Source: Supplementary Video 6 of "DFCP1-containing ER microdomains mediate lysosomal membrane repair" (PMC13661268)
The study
The authors damage lysosomes in cultured human cells, mainly with LLOMe (a compound that specifically injures lysosomal membranes), and study how the endoplasmic reticulum (ER) and phosphoinositide lipids are involved in the response.

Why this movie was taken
It follows a tracked lysosome in a live U2OS cell transiently expressing GFP-ER-FYVE-WDFY1 (green, an ER-targeted probe for the lipid PI3P) and mCherry-LAMP1 (magenta, lysosome membrane marker). LysoTracker (blue) marks acidic lysosomes; loss of its signal is used as a sign of membrane damage. The caption gives 250 µM LLOMe and 1 µM SAR405, an inhibitor of the PI3P-producing kinase PIK3C3/VPS34, 'as indicated in the video'; the frames seen carry no treatment label, so whether this clip shows LLOMe alone, LLOMe plus SAR405, or both in turn is unsure. Four stacked panels, top to bottom: merge, GFP-ER-FYVE, mCh-LAMP1, LysoTracker. Images every 10 s; printed clock 0 to 1090 s in the frames seen (caption says 30 min). Scale bar 500 nm. The time of LLOMe addition is not marked in those frames.

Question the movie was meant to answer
Does the PI3P probe signal at the lysosome change over time under the treatment, and how does any change relate to the LAMP1 and LysoTracker signals?

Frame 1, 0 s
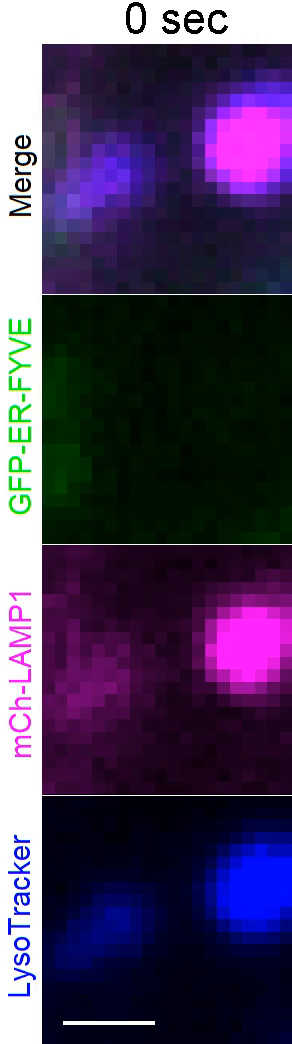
Lysosomes are degradative compartments whose V-ATPase pumps protons inward, and the limiting membrane, rich in LAMP1, must stay sealed to hold that acidity. LysoTracker is a weak base that accumulates in acidic lumens, so it leaves when protons leak out. LLOMe is converted by lysosomal cathepsin C into membrane-disrupting polymers, so it wounds lysosomes from within. In other work, damaged lysosomes recruit ESCRT proteins and form ER contacts that supply lipids for repair. Here the ER-targeted FYVE probe asks whether PI3P, made by VPS34, becomes available where ER meets the injured lysosome. The probe alone may not tell whether that PI3P lies in the ER or in the apposed membrane.

At this moment the main lysosome, roughly 500 nm across, looks intact: strong LAMP1 and strong LysoTracker coincide, so its lumen is acidic. A neighbouring elongated compartment carries weaker LAMP1 and LysoTracker, probably a smaller or less acidic endolysosome, or one partly out of focus. The ER-FYVE probe is near background at the bright lysosome, with only a faint diffuse haze beyond the dim neighbour, probably ER. So there is no detectable PI3P-probe enrichment at this lysosome yet, and no sign of damage, although whether LLOMe or SAR405 is already present is unknown.

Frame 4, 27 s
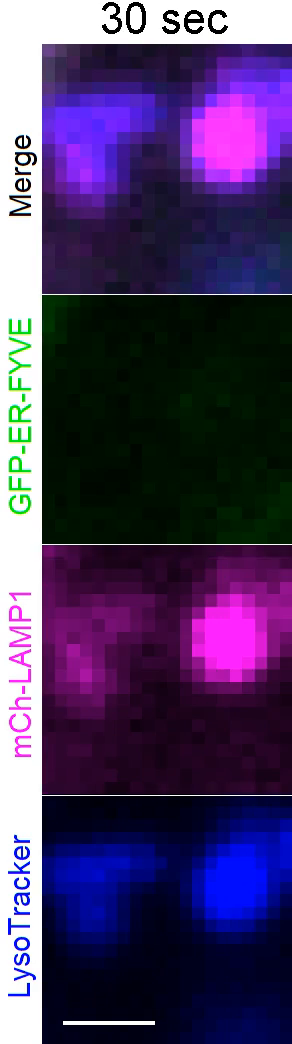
The tracked lysosome is still sealed and acidic at 30 s: LAMP1 and LysoTracker stay strong and overlapping, with no step down that would report proton leak. Its V-ATPase is evidently keeping up with any leak, so either LLOMe has not yet acted here or any injury is too small to discharge the lumen.

The change is in its surroundings. The dim neighbour goes from elongated to compact by 20 s, and by 30 s an acidic, elongated compartment lies against it, with LAMP1 about half as strong as the neighbour's, so it is probably another endolysosome. Because it appears within one 10 s interval, it probably moved in along microtubules or came into focus; contact or fusion cannot be told apart at this resolution. Another acidic compartment also abuts the main lysosome.

The ER-FYVE probe forms only faint patches that shift from frame to frame, briefly beside the main lysosome at 20 s and then gone. This fits ER tubules passing through, or a mobile PI3P-positive endosome touching the ER, rather than sustained PI3P-probe recruitment.

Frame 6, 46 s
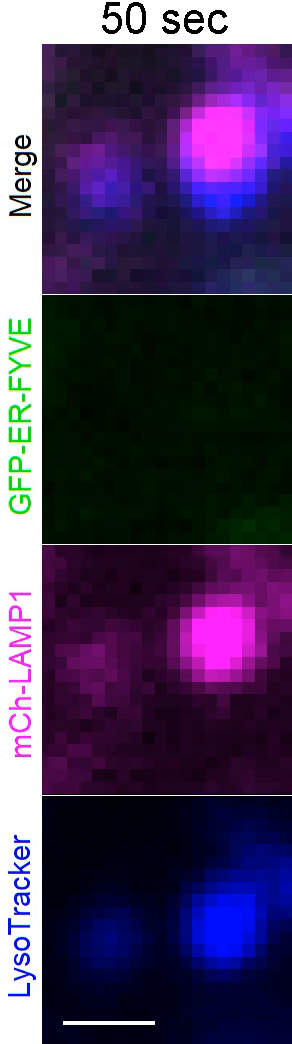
The tracked lysosome still holds its proton gradient at 50 s, with LAMP1 and LysoTracker both strong, so there is no sign yet of a leak its V-ATPase cannot offset. Its LysoTracker signal now sits slightly to one side of LAMP1. The dim neighbour shows a similar offset in roughly the same direction, so this is probably motion between sequential channel exposures rather than lumen separating from membrane.

The elongated acidic compartment beside the neighbour is gone by 40 s, leaving a compact, faint vesicle. LAMP1 fades there along with LysoTracker, which fits organelles moving away or out of focus better than deacidification, since a proton leak should spare LAMP1. That favours a transient encounter over fusion, without proving it. The acidic compartment on the main lysosome's other side remains close.

ER-FYVE stays near background at the lysosome, with only faint signal away from it, so ER-accessible PI3P has not detectably built up there. Without a treatment mark, this could be a pre-damage baseline or inhibited VPS34.

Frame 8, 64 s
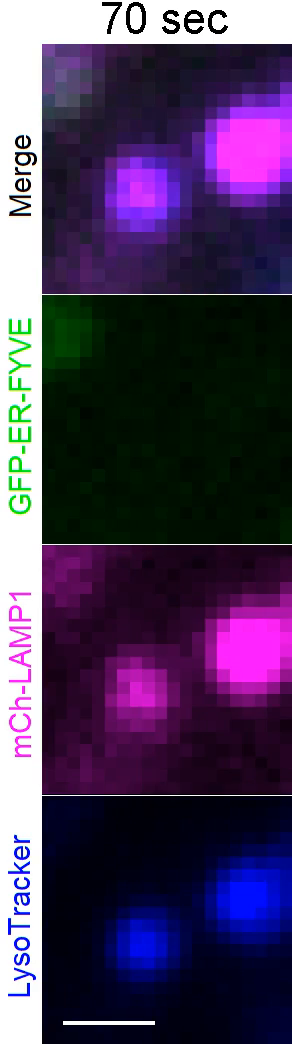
The main lysosome keeps its acidity through 70 s, with strong LAMP1 and LysoTracker still giving no evidence of a sustained leak. The earlier offset between them largely disappears by 60 s, which supports motion between exposures rather than membrane injury.

The neighbour changes most: still faint at 60 s, it becomes a compact, clearly acidic LAMP1-positive lysosome at 70 s. A membrane protein and a lumenal pH dye rising together within 10 s suggests the organelle came into focus, rather than V-ATPase suddenly acidifying it. Its earlier dimness was therefore probably not low acidity. Both lysosomes shift the same way as the main one nears the edge of view, so the neighbour may be the organelle being tracked.

Neither lysosome gathers ER-FYVE. A faint probe patch enters away from both, overlapping weak LAMP1 with almost no LysoTracker. It could be a PI3P-bearing endosome touching ER, or simply ER beside a LAMP1 compartment; a damaged lysosome cannot be inferred without seeing it lose acidity.

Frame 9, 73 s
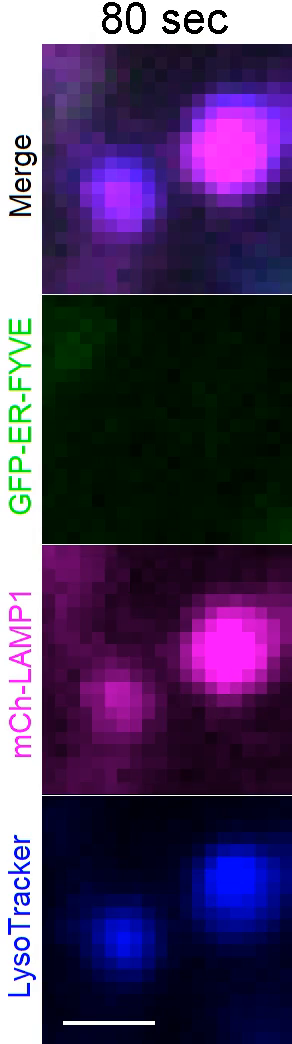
Both lysosomes remain sealed and acidic at 80 s, so any proton leak is still within what their V-ATPases can offset. The smaller lysosome keeps its compact LAMP1 and LysoTracker signals for a second frame, which supports the view that its earlier faintness came from focus rather than low acidity. Its slight dimming is no larger than earlier flicker and is not evidence of injury.

The two organelles shift together by roughly 100 nm, almost keeping their spacing. That fits shared movement of the surrounding cytoplasm or re-centring of the tracked view better than independent motor-driven runs, and leaves open which lysosome is being tracked.

The ER-FYVE patch away from both lysosomes has faded to a trace while diffuse LAMP1 persists there. This favours a passing ER element or PI3P-positive endosome over a lasting PI3P-rich contact. The probe still does not gather at either lysosome, so no damage-linked PI3P response is visible yet.

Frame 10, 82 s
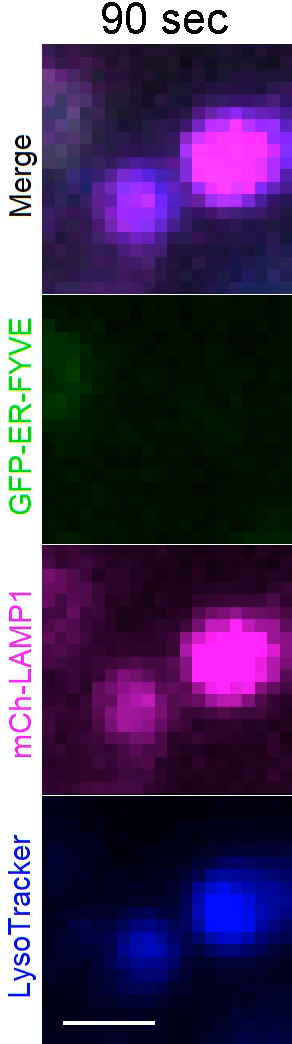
The smaller lysosome gives the first hint that its lumen and membrane signals are diverging: LysoTracker dims at 90 s while LAMP1 stays about as strong as before. A proton leak would look like this, because the weak base escapes while LAMP1 stays in the membrane, whereas focus drift should dim both. But it is one frame, the dye is not lost, and this organelle's signal has fluctuated before, so a brief shift between exposures is just as plausible. Its LysoTracker is slightly displaced from LAMP1, toward the main lysosome, which supports movement.

The main lysosome remains strongly acidic and LAMP1-rich, so any injury is not shared by both. The gap between them narrows slightly, without evident contact.

ER-FYVE does not gather at either one. Its faint patch persists away from both, over weak LAMP1 with little LysoTracker, so it is less fleeting than I suggested, possibly ER beside a PI3P-positive endosome.

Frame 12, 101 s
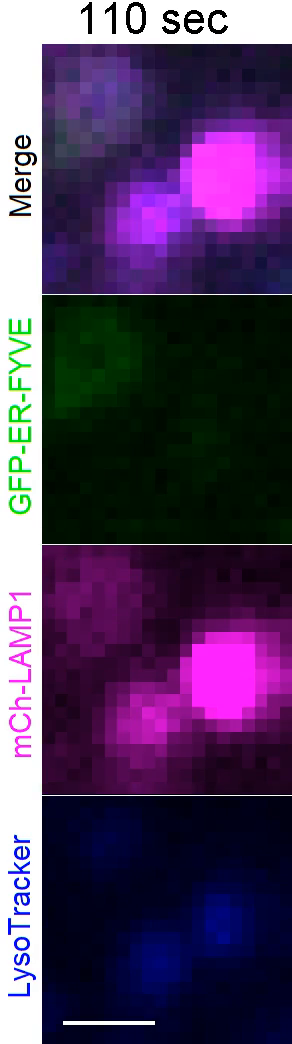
The main lysosome now shows the first convincing sign of losing its proton gradient. LysoTracker is still strong at 100 s and falls sharply by 110 s, while LAMP1 stays bright, so the membrane persists as the weak base escapes. Focus loss should dim both, although saturated LAMP1 could hide a modest drop. LLOMe-driven permeabilization faster than V-ATPase can offset is the likely cause, but one frame cannot show that it lasts. The smaller lysosome, now abutting the main one, also loses some LysoTracker while keeping LAMP1, so the leak may be shared, or part of the dimming may be general.

ER-FYVE has not clearly gathered at either lysosome, so acidity falls before any detectable PI3P-probe response here. Away from them, the probe patch has moved into view and forms a faint, uneven ring over diffuse LAMP1 and weak LysoTracker. This favours a PI3P-positive, weakly acidic endolysosome contacted by ER over the passing ER element I suggested earlier; whether it was damaged is unknown.

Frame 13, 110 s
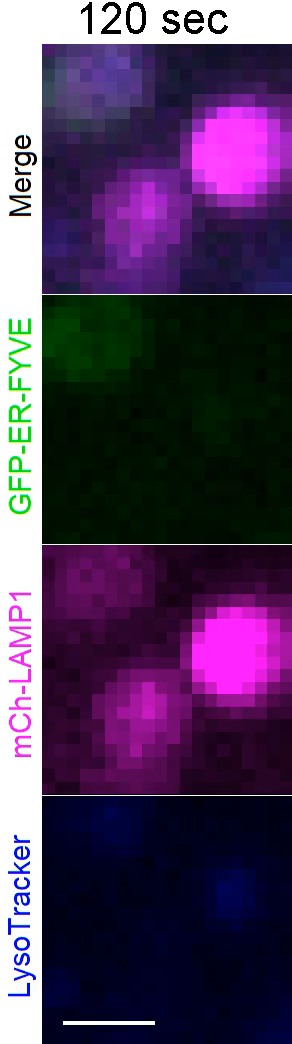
Both lysosomes have now largely lost their proton gradients, so the drop at 110 s was a continuing leak rather than a one-frame fluctuation. By 120 s the main lysosome holds only a trace of LysoTracker while LAMP1 stays bright, and the smaller one falls to near background with LAMP1 still plainly visible. Loss in both within about 20 s suggests LLOMe is already acting, with permeabilization outrunning the V-ATPase. The LAMP1 compartment beside the probe patch keeps its weak LysoTracker, which argues against general dimming.

The smaller lysosome's LAMP1 spreads wider and dims, and a gap reopens between the two. It may be swelling osmotically as its membrane leaks, but defocus or motion would look similar.

ER-FYVE still does not clearly gather at either discharged lysosome; PI3P accumulation may lag the leak, or SAR405 may be blocking VPS34. Its distant patch now looks filled, so the ring I described earlier is not a reliable sign of ER wrapping.

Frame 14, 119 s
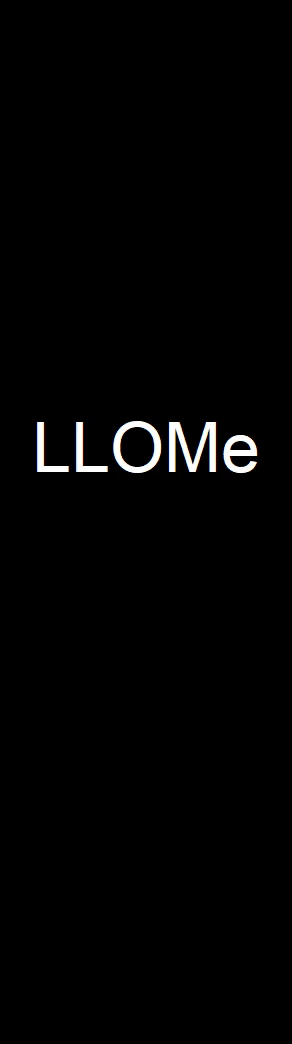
The cell is not visible here: a card reading "LLOMe" interrupts the movie after the 120 s image, so nothing can be said about whether the lysosomes lost more acidity, recovered or gathered the PI3P probe. The card most simply marks LLOMe addition, making 0 to 120 s the pre-LLOMe baseline and the low ER-FYVE at both lysosomes their resting state. It names no SAR405, so VPS34 inhibition is now a less likely reason for that low signal, though not excluded.

This undercuts my claim that LLOMe was already acting by 120 s. LLOMe must enter lysosomes and be processed by cathepsin C before it can wound them, so a LysoTracker drop beginning by 110 s would precede the drug if the card is placed exactly. The card may lag the actual addition; otherwise, spontaneous loss of acidity, dye bleaching or a focus shift are possible. The later frames must show whether the loss persists.

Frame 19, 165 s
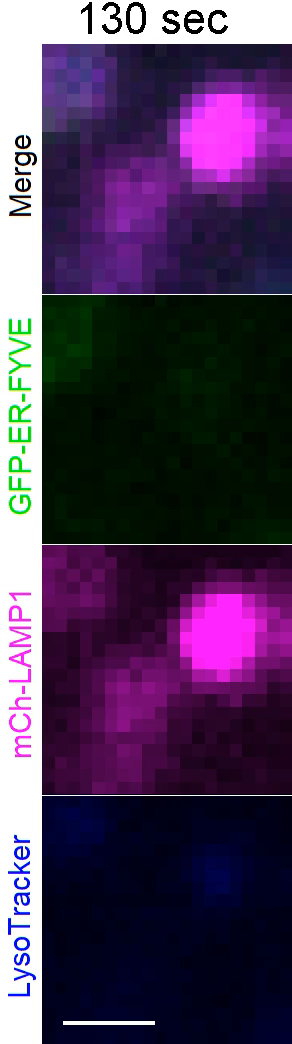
The tracked lysosome remains discharged at 130 s on the movie's clock: its LAMP1-rich membrane is still bright and compact, but its lumen holds only a trace of LysoTracker. Three successive images with low dye make a brief focus shift unlikely. The loss began before the LLOMe card, so its cause remains unsettled: the card may trail the actual addition, or the lysosome lost acidity before the drug. The remaining trace could reflect partial V-ATPase compensation or dye still leaving.

The smaller lysosome has no clear LysoTracker, and its LAMP1 is now a dim, elongated smear. That weakens my swelling suggestion, since osmotic swelling should round it up; defocus, movement or an overlapping LAMP1 compartment fits better.

ER-FYVE stays near background at both, so loss of acidity has not yet been followed by detectable PI3P-probe recruitment. The faint probe patch remains with the separate, weakly acidic LAMP1 compartment, probably a pre-existing PI3P-positive endolysosome near ER.

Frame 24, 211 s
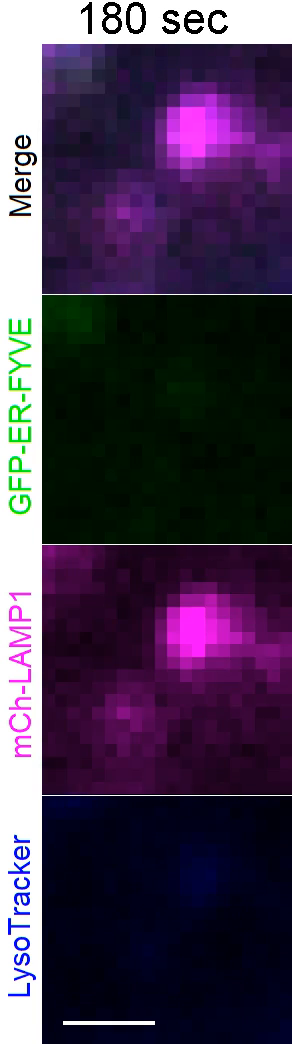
The tracked lysosome has not rebuilt its proton gradient by 180 s. Only a trace of LysoTracker persists and, if anything, weakens, so neither membrane resealing nor V-ATPase activity has restored acidity about a minute after the LLOMe card. Its LAMP1 also declines progressively, with the brightest core shrinking. Bleaching, slow focus drift or loss of membrane could each explain this, so it does not by itself show that the lysosome is shrinking.

A small LAMP1 compartment with little LysoTracker becomes distinct against the lysosome at 150 to 160 s, separates by 170 s and fades by 180 s. It could be a bud or tubule fragment leaving the lysosome, but a passing vesicle fits equally well, since part of the dim smear remains beyond it at 150 s. A weak LAMP1 extension on the lysosome's opposite side is similarly ambiguous.

ER-FYVE remains near background here, so sustained loss of acidity still has no detectable PI3P-probe response. The separate probe-positive compartment is leaving view, so its dimming is uninformative.

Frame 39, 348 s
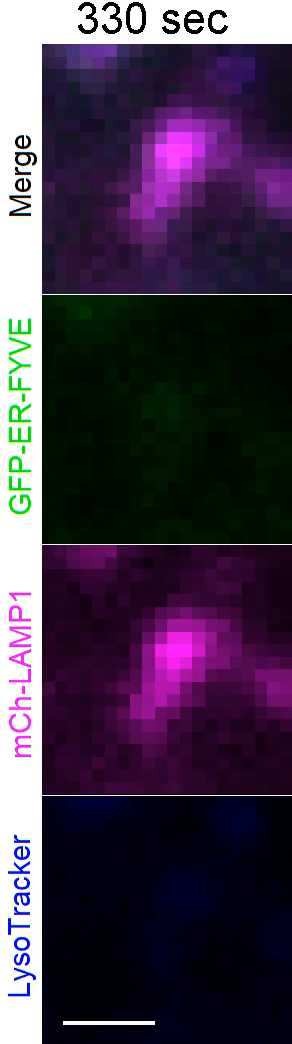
The tracked lysosome remains discharged to 330 s: LysoTracker stays at a trace while LAMP1 marks a persistent membrane, so neither resealing nor V-ATPase pumping has visibly restored acidity some 200 s after the LLOMe card.

The main change is an encounter between LAMP1 membranes. A nearby compartment, probably the earlier smaller lysosome, sharpens by 230 s, moves in and brightens until it touches the tracked lysosome at 280 s, then forms a continuous arm with it at 310 and 330 s. Damaged lysosomes can extend tubules in other work, but the inward approach favours docking or fusion; overlap below resolution could look the same. Its return to a compact form also supports defocus or motion, rather than membrane loss, behind the earlier smear.

A weakly acidic compartment passes beside the pair at 280 s, without evident delivery of acidity. ER-FYVE shows only a faint haze at the lysosome, within its earlier flicker, so no PI3P-probe response is established yet.

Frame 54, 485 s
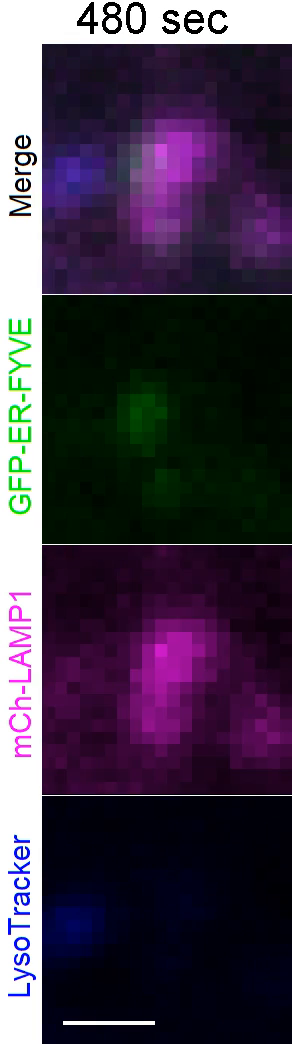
The discharged lysosome now shows its first sustained ER-FYVE enrichment. The probe gathers as a focal patch at 370 s, when its local excess roughly doubles, and stays through 400 s; it strengthens by 430 s, dips at 450 s and is strong again on one flank at 480 s, with a weaker second patch near the elongated end from about 440 s. This suggests that PI3P has become available to ER-anchored probe at discrete contacts, rather than all around the membrane, roughly four minutes after the LLOMe card. A PI3P-positive endosome lying alongside could look similar. The signal makes full VPS34 block less likely here, without proving VPS34 is the source.

LysoTracker stays at a trace, so probe recruitment follows loss of acidity but has not yet brought reacidification. An acidic, LAMP1-positive compartment is already close by at 370 s, when the probe first gathers, and lies against the lysosome from 440 to 460 s. It has left this site by 470 s, yet the probe patch remains, so that visitor did not simply carry it; whether it helped start the contact is open. The LAMP1 arm stays joined throughout, favouring stable docking or fusion over chance overlap.

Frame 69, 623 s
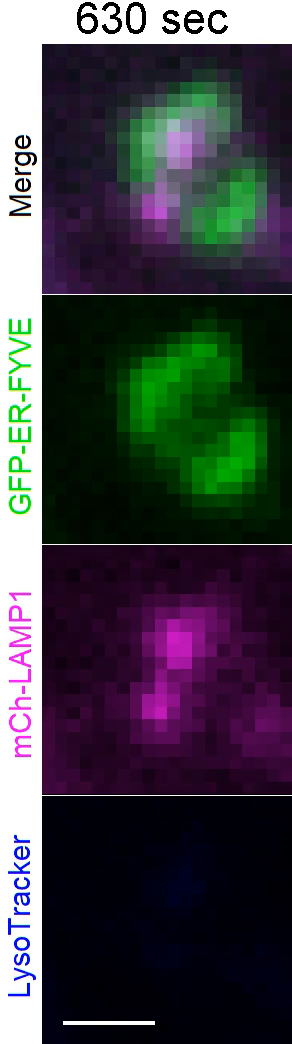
The PI3P-probe response now grows from a focal patch into two broad arcs around the still-discharged lysosome. A second ER-FYVE patch forms across from the first at 510 to 520 s, and the first lengthens along its flank by 530 s; both then extend and brighten, most strongly at 630 s. The first arc curves outside the LAMP1 core, as expected if ER spreads along a PI3P-bearing membrane. The second lies largely over LAMP1-poor space, between the lysosome and a dim third LAMP1 compartment, so it may be an omegasome-like ER domain or ER contacting another membrane. The probe could itself stabilize contacts by bridging ER to PI3P. Sustained growth argues against effective VPS34 inhibition here.

An acidic compartment overlaps the lysosome from 500 to 550 s, beside the site where the second patch forms, and has left it by 560 s; that patch goes on growing without it, so the visitor is not its carrier. An acidic LAMP1 compartment, possibly the same one, then lingers beyond the first arc until 580 s. The lysosome keeps only trace LysoTracker, so PI3P-probe accumulation has not brought reacidification. The earlier weak patch was not stable, and the LAMP1 arm resolves into a second focus joined by faint signal, which favours docking or a constricting link over the settled fusion I suggested.

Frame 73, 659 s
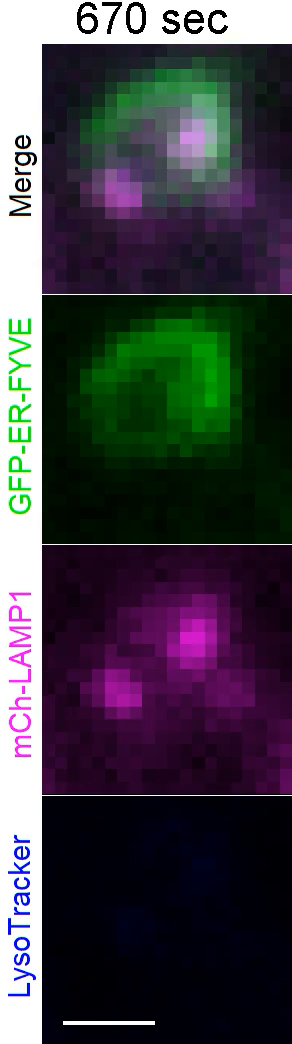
The two PI3P-probe arcs join into one curved ER-FYVE domain, suggesting that ER now envelops much of the discharged lysosomal pair rather than touching it at separate contacts. They become continuous by 640 s and form a nearly closed ring, roughly 800 nm across, at 660 s. Such fast closure could reflect probe spreading along ER or a tilted cup rotating through focus. Joining makes my idea of the second arc as a separate domain less likely. The ring is still largely LAMP1-poor along its rim, so ER wrapping or an omegasome-like domain fits better than a uniformly swollen lysosomal membrane.

The two LAMP1 foci stay about 360 nm apart to 660 s, then separate to about 500 nm at 670 s, when the smaller reaches the ring's edge. This favours separating, docked lysosomes or a stretching link over full fusion. Total ER-FYVE falls by about a fifth at 670 s, especially away from the main lysosome, but one frame cannot distinguish PI3P loss from tilt. LysoTracker stays at a trace, so envelopment has not yet brought reacidification.

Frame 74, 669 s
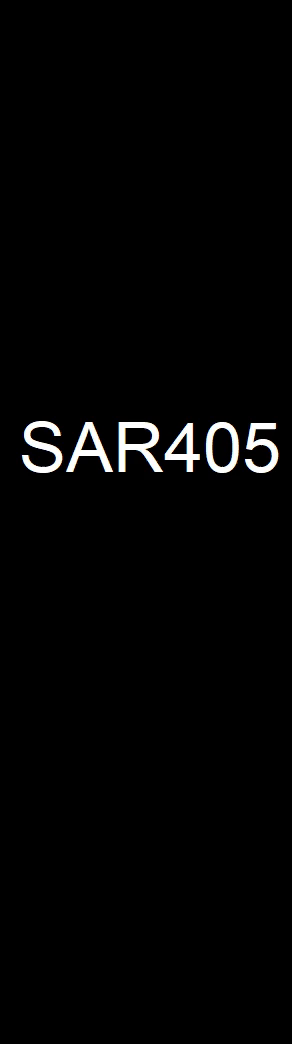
The cell is hidden here by a card reading "SAR405", so nothing can be said about whether the ER-FYVE domain persisted or the lysosomes regained acidity. The card most simply marks addition of the VPS34 inhibitor after the 670 s image, so this clip shows LLOMe, then SAR405. The low probe signal before 410 s was therefore probably not due to VPS34 inhibition, as I had left open, and the PI3P-probe ring assembled while the kinase was free to act.

The inhibitor now tests what sustains that ring. If VPS34 keeps replacing PI3P that phosphatases or PIKfyve consume, ER-FYVE should fall while LAMP1 remains; if PI3P turns over slowly, is shielded by the probe or comes from another kinase, the ring should linger. The weakening at 670 s precedes the card, so it cannot simply be credited to SAR405, although the LLOMe card also followed the LysoTracker drop and card timing may be imprecise.

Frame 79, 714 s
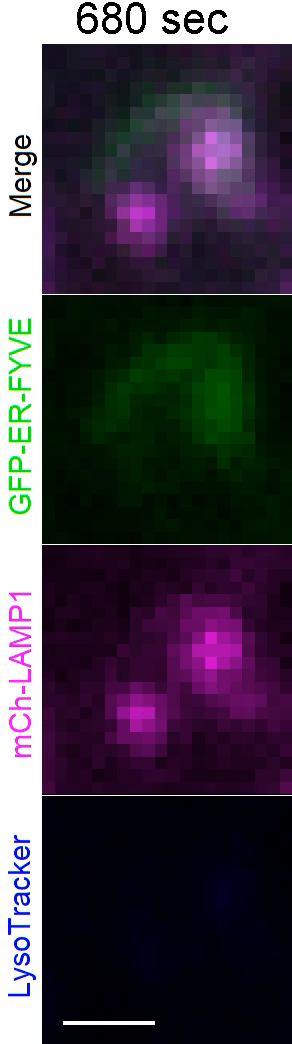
The ER-FYVE domain persists but is reduced at 680 s, the first image after the SAR405 card: a dim, open arch remains where a nearly closed ring stood at 660 s, and total probe signal has halved since 670 s. The probe is strongest over and beside the main lysosome, trails off along the LAMP1-poor arm, and is near background at the smaller LAMP1 focus. LAMP1 stays bright in both foci, so the lysosomes have not simply left focus, although the ring could still have tilted.

This is what PI3P loss would look like if consumption outpaced VPS34 synthesis. The speed does not exclude SAR405: in this study's SAR405-only clip most of the same probe's foci disappear within 20 s of the card, and another VPS34 inhibitor disperses a FYVE probe within 1 min (PMC4209782). The card may also sit later or earlier than the true addition. The smaller drop at 670 s still precedes it, so SAR405 is the likely cause of the steep fall but not the proven one.

The foci remain roughly 500 nm apart with no clear LAMP1 bridge, favouring separate lysosomes over a stretching link. LysoTracker stays at a trace, so the main lysosome retains some ER-FYVE without having reacidified.

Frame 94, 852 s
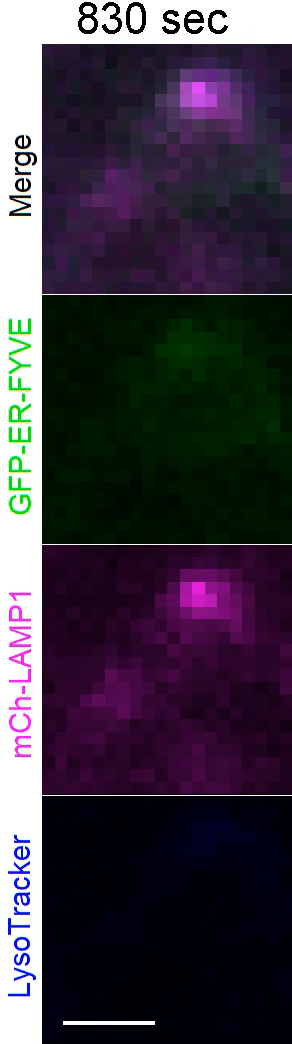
The lysosome's strong PI3P-probe domain collapses soon after the SAR405 card and does not recover. The bright ER-FYVE arch is almost gone by 700 s, leaving a weak patch at the main lysosome. The enclosure does not vanish entirely: by 790 to 820 s a dim, hollow outline, about 550 nm between rim centres, extends from that patch around a LAMP1-poor centre, at roughly one fifth of the earlier ring's intensity. Since the probe is ER-anchored, this may be ER still wrapped there after most PI3P has gone, or a residual PI3P pool; losing the bright signal is not losing the contact.

The main lysosome's LAMP1 dims briefly at 760 s but is bright again by 780 s, so the probe loss is not simply loss of the organelle or focus; bleaching should be more gradual. This best fits PI3P being consumed rapidly once VPS34 stops replacing it, and weakens the idea that the probe shields PI3P. Natural termination is less likely, because a lysosome in this study's LLOMe-only clip stays probe-positive for many minutes, but the decline that began at 670 s keeps it open.

LysoTracker stays at a trace, so completed reacidification does not explain the ending signal. The two LAMP1 foci come back together at 710 to 720 s, then move roughly 700 nm apart, so they re-meet rather than separate steadily; the smaller fades from 800 s, probably leaving focus.

